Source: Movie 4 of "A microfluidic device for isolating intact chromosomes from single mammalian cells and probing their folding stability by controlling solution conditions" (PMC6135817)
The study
The authors burst single M-phase mouse cells by osmotic shock in micropockets of a PDMS microfluidic device, pick up individual released chromosomes with antibody-coated microspheres held by optical tweezers, and test how the chromosomes respond to solution conditions.

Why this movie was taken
It belongs to the tests of handling conditions for chromosomes from mouse embryonic stem (ES) cells. The cells express MBD-RFP, which binds methylated DNA, abundant in the peri-centromeric region; anti-RFP microspheres (6 µm diameter) attach there. The cells were arrested with demecolcine. After bursting, the chromosomes were exposed to Triton X solution containing 100 mM KCl; a companion movie used no salt. Single-panel greyscale fluorescence, 100× objective, real-time playback. DNA dyes in the protocol are Hoechst 33342 and YO-PRO-1; which is imaged here is not stated. Elsewhere in the paper the microspheres are seen by autofluorescence. No clock or scale bar is visible in the two frames checked.

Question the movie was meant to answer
What is the shape of isolated ES cell chromosomes in solution with 100 mM KCl, and how does a captured chromosome behave when dragged through the liquid?

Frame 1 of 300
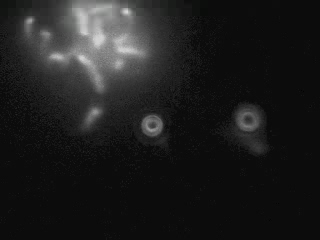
These are the mitotic chromosomes of a mouse ES cell, freed from the cell and now held together only by their own folding. In a living M-phase cell, condensins and topoisomerase II compact each chromatin fibre into a rod, and cations help by screening the repulsion between DNA phosphates. Demecolcine blocked the spindle, so the cell stopped with its chromosomes condensed. Osmotic bursting then released them, and Triton X should remove remaining membrane. The test is whether 100 mM KCl keeps the rods compact, and whether one stays intact when a microsphere, bound through MBD-RFP at its peri-centromere, drags it against the liquid.

At this moment the chromosomes remain condensed: the cluster contains distinct short rods, some gently curved, roughly one to two microsphere diameters long, rather than a spread chromatin cloud. The haze around them is probably out-of-focus chromosomes, though loosened chromatin could contribute. Several rods are brighter toward one end, which might mark the peri-centromere, since mouse chromosomes are telocentric and an MBD probe concentrates at that region in mouse ES cells (PMC4050349), but tilt could do the same. Two ring-like microspheres lie outside the cluster. A dim, blurred body beside the farther one may be a captured chromosome; it would have to follow its sphere while other chromosomes moved differently to show attachment.

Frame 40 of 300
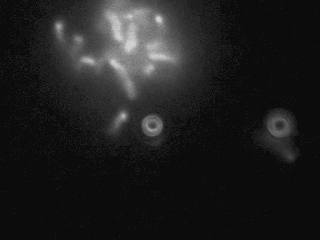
The chromosomes stay folded as the liquid around them is shifted, so 100 mM KCl appears to preserve the rods over this short interval. The near microsphere keeps its place, presumably in the optical trap, while the whole remaining scene moves together by about one and a half microsphere diameters: the cluster comes closer to the trapped sphere and the far sphere, beyond it, moves away. That is a stage movement bringing the trapped sphere nearer to the chromosomes, not chromosome motility. The long curved rod keeps its length, nearly two sphere diameters, and becomes only slightly straighter. The cluster largely keeps its spacing, perhaps because the chromosomes adhere to each other, share residual material or rest on a surface. The lone rod lags by about a fifth of a sphere diameter and turns, suggesting a looser hold.

A faint body beside the trapped microsphere swings from its downstream side to a more transverse position as the stage slows and its path begins to turn. It could be an out-of-focus captured chromosome that follows the flow like a wind vane. The far sphere and its dim neighbour move together, but so does the whole field, so their binding is not tested here.

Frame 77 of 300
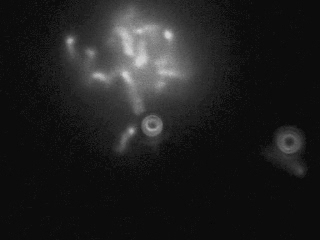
The chromosomes are brought up to the trapped microsphere without visible unfolding, and none is visibly captured yet. The stage first continues its approach, carrying the cluster and far sphere together by about three quarters of a microsphere diameter, then nearly stops and resumes as a slow sideways drift. The lone rod now keeps pace with the cluster, weakening my suggestion that it is held more loosely.

The long chromosome pivots slightly and looks a little straighter, with its length essentially unchanged at nearly two microsphere diameters. Such turning without stretching suggests a folded rod, probably hinged near its cluster end, though slight tilt could contribute.

The lone rod presents its brighter end to the sphere, while the long rod presents its dimmer end. If brightness marks the MBD-RFP-rich peri-centromere, the lone rod is better placed for antibody binding. The faint body now lies on the side toward which the main approach carried the liquid. It was on a different side when the stage moved in another direction, which is consistent with a tethered, out-of-focus chromosome, but binding remains unproven.

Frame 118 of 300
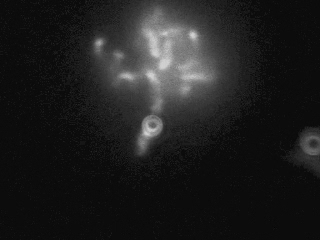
The lone chromosome now meets the trapped microsphere, making this the first plausible capture, though binding is not yet proven. As the stage carries the chromosomes on, the rod's brighter end reaches the sphere and overlaps its rim. That end then advances less than the free end, so the rod swings around the contact without visibly lengthening. Anti-RFP binding to MBD-RFP at the peri-centromere could hold it, but the sphere could also simply block it or overlap it at another depth. Pulling the rod away would separate these.

The long chromosome also flexes: its cluster end travels about one sphere diameter with the others while its tip, near the sphere, advances only about a third of that, turning a nearly straight rod into a bent one. Contact, or liquid slowed around the stationary sphere, could hold back the tip; the rod bends while keeping its folded form. The chamber liquid probably moves with the stage, so flow past this rod should be mainly local to the sphere. The cluster shows no obvious decompaction.

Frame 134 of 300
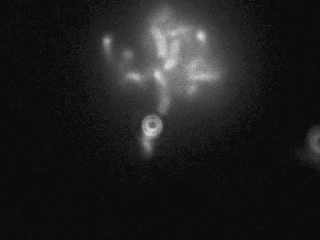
The lone chromosome now behaves more like one tethered to the microsphere. As the stage carries the field onward by roughly a third of a microsphere diameter, the rod's free end travels with the cluster while its brighter end stays at the trapped sphere's rim. The rod therefore swings from slanted to nearly perpendicular to the direction of travel, without visible lengthening. A rod merely overlapping the sphere at another depth should have slid along whole. Antibody binding near the peri-centromere is the likely anchor, although snagging on the sphere's edge remains possible until the rod is pulled away from the cluster.

The long chromosome is not captured: its tip now moves with its cluster end and clears the sphere, so any earlier contact or local drag held it only briefly. It remains gently curved, with its length little changed. The chromosomes still show no decompaction, consistent with folding that withstands these weak forces in 100 mM KCl.

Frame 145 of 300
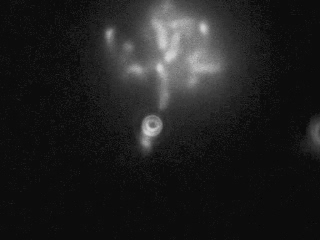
The captured chromosome is staying with the microsphere while its neighbours begin to be carried away. The stage has turned, and the cluster and far sphere move off by about 0.4 microsphere diameter. The rod's brighter part stays at the trapped sphere's rim, and its free end follows by less than half that distance. A loose rod should have gone the full distance, so an anti-RFP tether near the peri-centromere gains support. But liquid carried with the stage would push this rod toward the sphere, so simple blocking is not excluded. The rod looks shorter and brighter, probably because it tilts or tucks under the sphere rather than condensing.

The long chromosome leaves with the cluster, confirming it is free of the sphere. Its tip lags slightly and the rod straightens, as a flexible rod led from its cluster end would. Chromosomes at the cluster's side blur as the stage moves, more likely focus than unfolding.

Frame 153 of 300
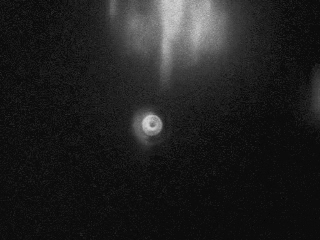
The captured chromosome now appears to be swept around the microsphere while the liquid carries the others away. The stage speeds up sharply: the far sphere shifts by more than one and a half microsphere diameters over the interval and the cluster streaks along its path. The rod no longer trails upstream as a distinct bright piece; a faint crescent hugs the trapped sphere's flank, starting on the side where the rod lay and reaching toward the downstream side. That fits a rod pivoting about a tether as drag rises, its signal spread by the sweep during exposure and by defocus, though the faint body seen earlier may contribute. A merely blocked rod could also be slipping past, so binding gains support only if the signal remains at the sphere afterward.

The long streaks of free chromosomes are motion smear and say nothing about stretching or unfolding. Before the fast move, the long rod had straightened at about the same length, so its folding still looked intact.

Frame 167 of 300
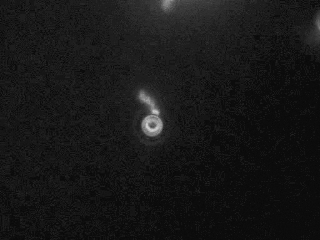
The chromosome is now held by one end to the trapped microsphere, and its free end trails downstream as the other chromosomes are carried away. Its compact bright end stays sharp at the rim, while the rest first appears as a blurred arch, then settles into a straighter, slightly bent rod as the stage slows. A rod that was only blocked would have left with the liquid once past the sphere, so attachment is now well supported. Its attached end has come round from one side of the sphere to nearly the opposite side, so the sphere probably turned with it. Anti-RFP binding at the MBD-RFP-rich peri-centromere is the likely tether, and the bright spot fits that site, though nonspecific sticking is possible. The sweep blurred its identity, but the length and bright end match the lone rod before contact, whereas the faint body was much dimmer and never in focus, so the lone rod is the better candidate.

At about 1.2 to 1.3 microsphere diameters long, close to the lone rod's length before contact, the chromosome shows no obvious stretching or unravelling: it bends and pivots as a folded unit under this drag in 100 mM KCl.

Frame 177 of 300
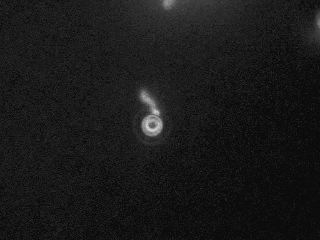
The tethered chromosome barely changes, holding its folded shape as the drag on it almost disappears. The remaining chromosomes drift only about a tenth of a microsphere diameter farther away, so the stage has nearly stopped. The captured rod's bright end stays at the trapped sphere's rim while its free end swings by a similarly small amount, from residual flow or Brownian motion.

The rod neither shortens clearly nor coils up as the flow fades: it stays just over one microsphere diameter long, with the same gentle bend. Flow was therefore probably not stretching it much, and its length would reflect its own compaction in 100 mM KCl. This interval seems to hold only one new camera image, though, so slower relaxation could be missed. The rod looks narrower just beyond the bright end and broader, softer toward the free end, more likely because it slopes out of focus than because chromatin is loosening there.

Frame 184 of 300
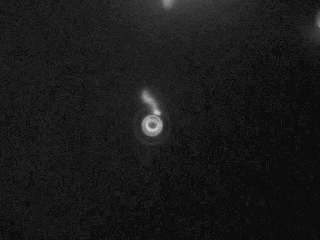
The captured chromosome is now almost at rest, and it keeps the same form without drag. The free chromosomes no longer move relative to the trapped microsphere, so the stage has stopped and little flow should act on the rod. Its bright end stays at the sphere's rim and its free end shifts by only about a tenth of a microsphere diameter. That shift repeats the direction of the previous one, so it looks less like random Brownian motion than like slow settling, from the last residual flow, a slight turn of the sphere or relaxation within the chromosome.

The rod remains about 1.2 to 1.3 microsphere diameters long, and its bend is largely kept. A bend that persists in nearly still liquid is not being held by strong flow; it could belong to the chromosome's own shape or be fading slowly. Either way, 100 mM KCl keeps the chromosome folded, but the interval again seems to contain only one new camera image, so it says little about slow relaxation. The tether will be tested better when the stage moves again.

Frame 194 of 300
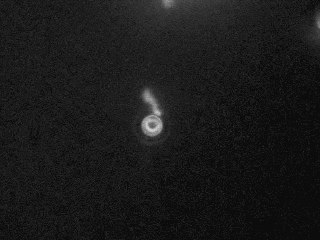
The tethered chromosome keeps its folded form in nearly still liquid while its free end continues to creep the same way. Its near end stays at the microsphere's rim, its length remains about 1.2 to 1.3 microsphere diameters, and its free end again shifts by about a tenth of a diameter. Three small shifts in one direction are hard to explain as thermal jiggling. They fit slow settling after the sweep, which turns the rod gradually toward a more upright stance on the sphere: weak residual flow, slow rotation of the sphere, or slow relaxation of the chromosome's bend could each do this. A gentle bend is still present, so part of it may be the chromosome's resting shape.

The bright end now merges more smoothly into the rod instead of standing out as a separate spot. A slight roll or tilt about the tether probably explains this better than any change in MBD-RFP binding or chromatin packing. With again only about one new camera image and almost no drag, this interval adds little about the tether's strength or the chromosome's stretchiness.

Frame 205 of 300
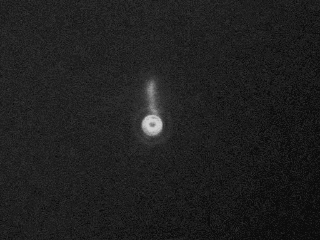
The tethered chromosome is probably being dragged again, and it responds by straightening downstream while the tether holds. The other chromosomes have gone from view, so the stage has apparently moved farther the same way, and the rod now points in the direction they were carried. Its near end stays at the rim of the trapped microsphere, strengthening the case for a firm attachment.

The bend seen at rest is largely pulled out, consistent with a flexible folded fibre aligned by drag. The rod's visible length rises from about 1.3 to 1.6 microsphere diameters. Some of this could be elastic extension of the condensed chromatin, but unbending and a tilt into the focal plane would also lengthen it, as would motion blur. The rod is dimmer along its length, yet its total signal barely changes, so its light is spread over a larger image and chromatin has not been lost. The microsphere and the background brighten as the bright cluster leaves, probably because the camera or display raises its gain, so the sphere's changed ring need not mean a focal shift. Shortening once the liquid is still would support reversible stretching or bending.

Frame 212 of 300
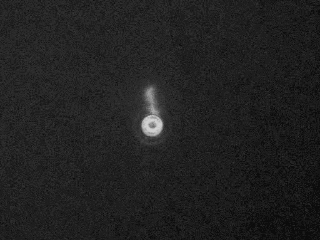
The tethered chromosome shortens back toward its resting form, as a folded fibre would if the drag on it eased. Its near end stays at the trapped microsphere's rim while its free end draws in by about a third of a microsphere diameter, returning the rod to roughly 1.3 to 1.4 diameters, and the slight bend returns. With no other chromosomes in view, slowing of the flow is inferred, and a single new camera image cannot show how fast the recovery was.

The recovery argues against lasting unravelling in 100 mM KCl, because chromatin pulled out irreversibly should have stayed long. It does not prove elastic stretch. In other work, mitotic chromosomes of mouse fibroblasts have a Young's modulus of about 370 Pa (PMC7528058), so lengthening a rod this thick by a fifth should take on the order of 100 piconewtons, and human chromosomes stretch reversibly up to about 300 piconewtons (PMC9117150). Drag on a rod this small is probably only a few. Rebending and tilting out of focus may therefore explain most of the apparent change in length, unless these chromosomes are unusually soft. The broader free end fits either tilt or recoil.

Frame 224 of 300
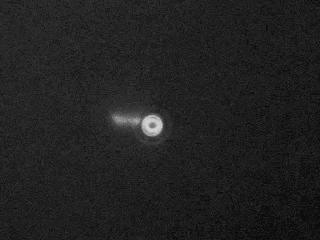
The captured chromosome swings about a quarter turn around the trapped microsphere, which is best explained by a change in drag direction, probably because the operator moved the stage another way. With no free chromosomes in view, that flow is inferred. Random rotation is an unlikely cause, since Brownian turning of a 6 µm sphere this far should take minutes.

The rod's attached end travels around the rim too, so the antibody tether has probably kept its place on a sphere that rotated, as a trap holds a sphere's position but barely resists its spin. Rolling or sliding of the rod over the surface cannot be excluded.

During the sweep the rod becomes a faint fan, narrow near the sphere and wide at the free end, as expected of a pivoting rod smeared within one exposure. It then reappears compact, almost straight and about 1.4 to 1.5 sphere diameters long. The chromosome thus tolerates quick reorientation in 100 mM KCl without visible unravelling or clear stretching.

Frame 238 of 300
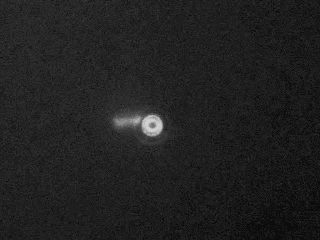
The tethered chromosome settles after its quick swing, keeping its folded form with its attached end still at the microsphere's rim. It turns only about 10 to 15 degrees more, and its visible length goes from about 1.4 to 1.3 microsphere diameters, close to its earlier resting value. Easing drag would explain this, although the flow cannot be seen and a slight tilt would also shorten the rod.

The rod's free end dips while the part next to the sphere shifts slightly the opposite way, leaving a gentle bend. Spin of the sphere alone should carry both ends the same way around it, so this small motion more likely reflects flexing or pivoting near the tether, driven by residual flow or thermal motion. The dimmer stretch between the two brighter parts probably comes from bending or focus rather than local unfolding. With only about two new camera images here, the pace of relaxation remains uncertain.

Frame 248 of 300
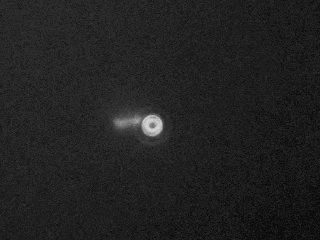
The tethered chromosome is nearly at rest and keeps its folded form. Its attached end stays beside the microsphere's rim, its visible length remains about 1.3 sphere diameters, and its free end shifts by less than about a tenth of a diameter, within what thermal motion or fading flow would give.

The dimmer stretch between the rod's two brighter parts has partly filled in, and the bend there looks gentler. Chromatin that had locally unfolded would be unlikely to repack so quickly, so this supports the earlier reading of a bend or focus effect.

The rod also does not swing back toward its orientation before the quarter turn. A chromosome bent sharply at a fixed anchor should tend to recoil once drag eases, so its staying put slightly favours the sphere having rotated with the tether. Weak, unseen flow could also hold it there, and this interval adds only about one new camera image.

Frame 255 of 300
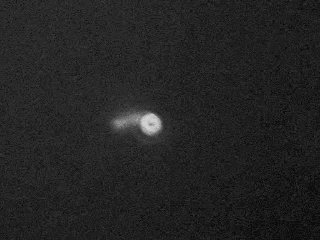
The tethered chromosome flexes into a clearer arch as the microsphere begins to move. The sphere shifts about a tenth of its diameter, mostly toward the chromosome's side, and its image is smeared along that direction, so it was caught moving during the exposure. Flow could be pushing the sphere off the trap's centre as the stage starts again, or the operator could be moving the trap; this image does not separate them.

The rod's attached part now merges with the rim nearer the sphere's flank, while its free end hardly moves. A small spin of the sphere carrying the tether round, with the free end lagging against the liquid, could produce this, as could flow bowing the rod's middle. The rod looks softer, as motion blur and tilt would make it, but its reach from the sphere is unchanged at about 1.3 to 1.4 sphere diameters and its total signal is not reduced. The chromosome shows no trailing chromatin threads or lasting loosening, and only one new camera image supports this reading.

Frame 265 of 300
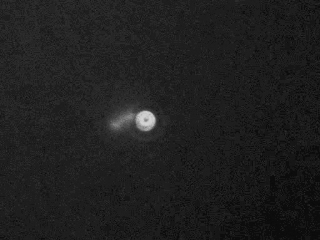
The captured chromosome is carried along with its microsphere and straightens out of its arch without unravelling. The sphere moves about 0.3 of its diameter, mostly toward the chromosome's side, and the attached end keeps pace at the rim, which again supports a firm tether. The free end moves only about half as far and dips slightly, so the rod becomes more slanted, probably by pivoting near the tether or through a small spin of the sphere.

The rod's visible length is about 1.2 to 1.3 sphere diameters, slightly less than before, as expected when its free end lags behind a sphere moving toward it and the rod tilts. The chromosome also looks dimmer, but the background dims with it, so a display or camera change is likelier than chromatin loss. The sphere's edge sharpens as its motion smear ends, and its outline looks slightly smaller, which suggests that it now sits at a different height as well.

Drag could have pushed the sphere off the trap's centre, or the trap itself may have shifted. With effectively one new camera image and no free chromosomes in view, these cannot be separated.

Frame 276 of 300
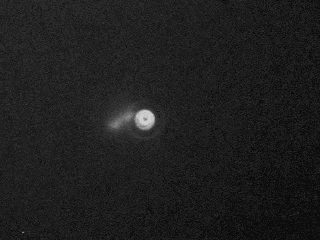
The tethered chromosome barely changes, staying folded and attached as the microsphere settles. The sphere shifts by only about a twentieth of its diameter, and the rod goes with it: its near end stays beside the rim and its length remains about 1.3 to 1.4 sphere diameters. The rod becomes slightly straighter, but a change this small could come from thermal flexing, weak residual flow or tilt.

The sphere also does not spring back from its recent shift of roughly 2 µm. Drag alone would have to stay strong and steady to hold a 6 µm sphere that far off the trap's centre, so a repositioned trap or field of view now seems somewhat likelier than the drag explanation I offered earlier. Steady flow remains possible, since the rod still points roughly toward the side to which the sphere moved. Either way, the chromosome shows no progressive lengthening or trailing chromatin in 100 mM KCl. Its softness persists, consistent with lying partly out of focus.

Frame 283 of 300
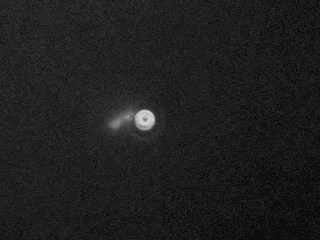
The tethered chromosome stays folded and attached, relaxing only slightly from straight to gently bent. Its near end remains beside the microsphere's rim, its free end hardly moves, and its visible length is still about 1.3 sphere diameters. The part next to the sphere now lies a little flatter than the outer part, a flexing small enough for thermal motion or a slight change of tilt. The free end also looks broader and blunter, but with no increase in length and no trailing threads, focus or tilt is likelier than loosening chromatin.

The sphere keeps its shifted position while this bend returns. Drag strong enough to hold the sphere off the trap's centre should tend to keep the rod straight, so this modestly favours a repositioned trap or field of view over steady flow. The interval appears to hold just one new camera image, so it adds little about how stable the folding is in 100 mM KCl.

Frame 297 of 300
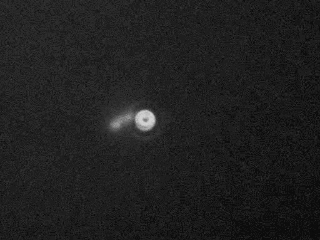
The tethered chromosome ends the movie at rest and still folded on its microsphere. Its near end stays beside the rim, its visible length remains about 1.2 to 1.3 sphere diameters, and both sphere and rod shift by only a few hundredths of a diameter, within thermal motion or a trace of residual flow. The free end, broad and blunt a moment ago, is a more compact spot again, which favours focus or tilt over loosening chromatin.

That free end is now slightly the brighter part, while the compact bright spot that marked the attached end after capture no longer stands out. The rod now looks out of focus, so this does not by itself move the peri-centromere. A peri-centromeric tether remains likely from the antibody design, but is not shown here.

Across the movie, this chromosome bent, swung and returned to a similar length, with no lasting unravelling and no clear loss of signal. In the companion movie without salt, a captured chromosome was instead drawn out to about four sphere diameters when dragged, trailing as a faint strand. That contrast fits 100 mM KCl screening DNA's charge enough to keep the chromosome compact, although drag was not calibrated in either movie.

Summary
Mitotic chromosomes freed from a mouse ES cell remained compact through their own folding, which condensins, topoisomerase II and charge screening by cations are known to support. Frames 1 to 77 show a cluster of distinct, often curved rods, which the moving stage brought to a trapped anti-RFP microsphere. A lone rod met the sphere by frame 118 and stayed at its rim while the others moved on (frames 134 to 145). Rapid movement then swept a rod around the sphere (frame 153). By frame 167 a chromosome, probably the same one because its length and bright end match, was held at one end and trailed downstream. It kept a gentle bend while its free end crept slowly in one direction (177 to 194), straightened and looked longer under probable drag (205), then shortened (212). It swung a quarter turn by frame 224, settled by frame 248, and travelled with the sphere during a shift of between two and three micrometres (255 to 265). It ended folded and attached (297). MBD-RFP binding is the likely tether but was not shown directly.

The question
In 100 mM KCl, the chromosomes are compact, separate rods, straight or gently curved (frames 1, 145). The captured one is about 1.2 to 1.4 sphere diameters long, roughly 7 to 8 µm if the visible ring marks the full sphere, and the lone rod had a similar length before contact. When liquid moves past it, it trails from one end, pivots and bends (frames 167, 205, 224). Its apparent rise to about 1.6 diameters was temporary, and unbending, tilt or blur explains it more easily than stretch. It shows no lasting unravelling, and its total signal stays roughly constant (frames 194, 248, 297). In the companion movie without salt, a dragged chromosome was drawn out to about four sphere diameters beyond the sphere. The pair supports a role for salt in keeping the folding stable. Flow is mostly inferred once free chromosomes leave view, and with one chromosome per condition and uncalibrated force, stiffness cannot be measured.

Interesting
First, salt seems to change stiffness greatly. Mouse fibroblast mitotic chromosomes have a modulus near 370 Pa (PMC7528058), so a few piconewtons of drag should extend them by about one percent, as the near-constant length here would allow. The several-fold extension without salt then implies softening by perhaps a hundredfold, unless the drag there was much greater. The response need not be one-directional: human chromosomes in 480 mM KCl also lengthen and soften (PMC9117150). Confidence is moderate for the direction and low for the size. Dragging one chromosome at a known speed while changing KCl would test it. Swelling is not needed to explain the size of these rods: the tethered one covers roughly 28 µm², between the areas of isolated ES chromosomes 19 and X, 18 and 36 µm² (PMC7431861).

Second, the cluster largely keeps its arrangement while being moved (frames 1 to 145). Chromosomes released from detergent-lysed mouse fibroblasts also come out as a bundle, and nuclease removes its connectivity (PMC7528058), so chromatin links are plausible here. Surface adhesion or simple transport with the liquid could also explain it. Confidence in linkage is low. Pulling one chromosome away, with and without nuclease, protease or topoisomerase II treatment, would separate these.

Third, the tethered rod bends repeatedly near the sphere, with a narrower or dimmer stretch there (frames 177, 238). It could be a soft hinge near the peri-centromere; human centromeres are softer than the rest of the chromosome (PMC13658011), and without salt a dim gap opens between the sphere and the chromosome's bright spot. Focus is a strong alternative. Confidence is low. Three-dimensional imaging with a centromere marker under calibrated flow would test it.

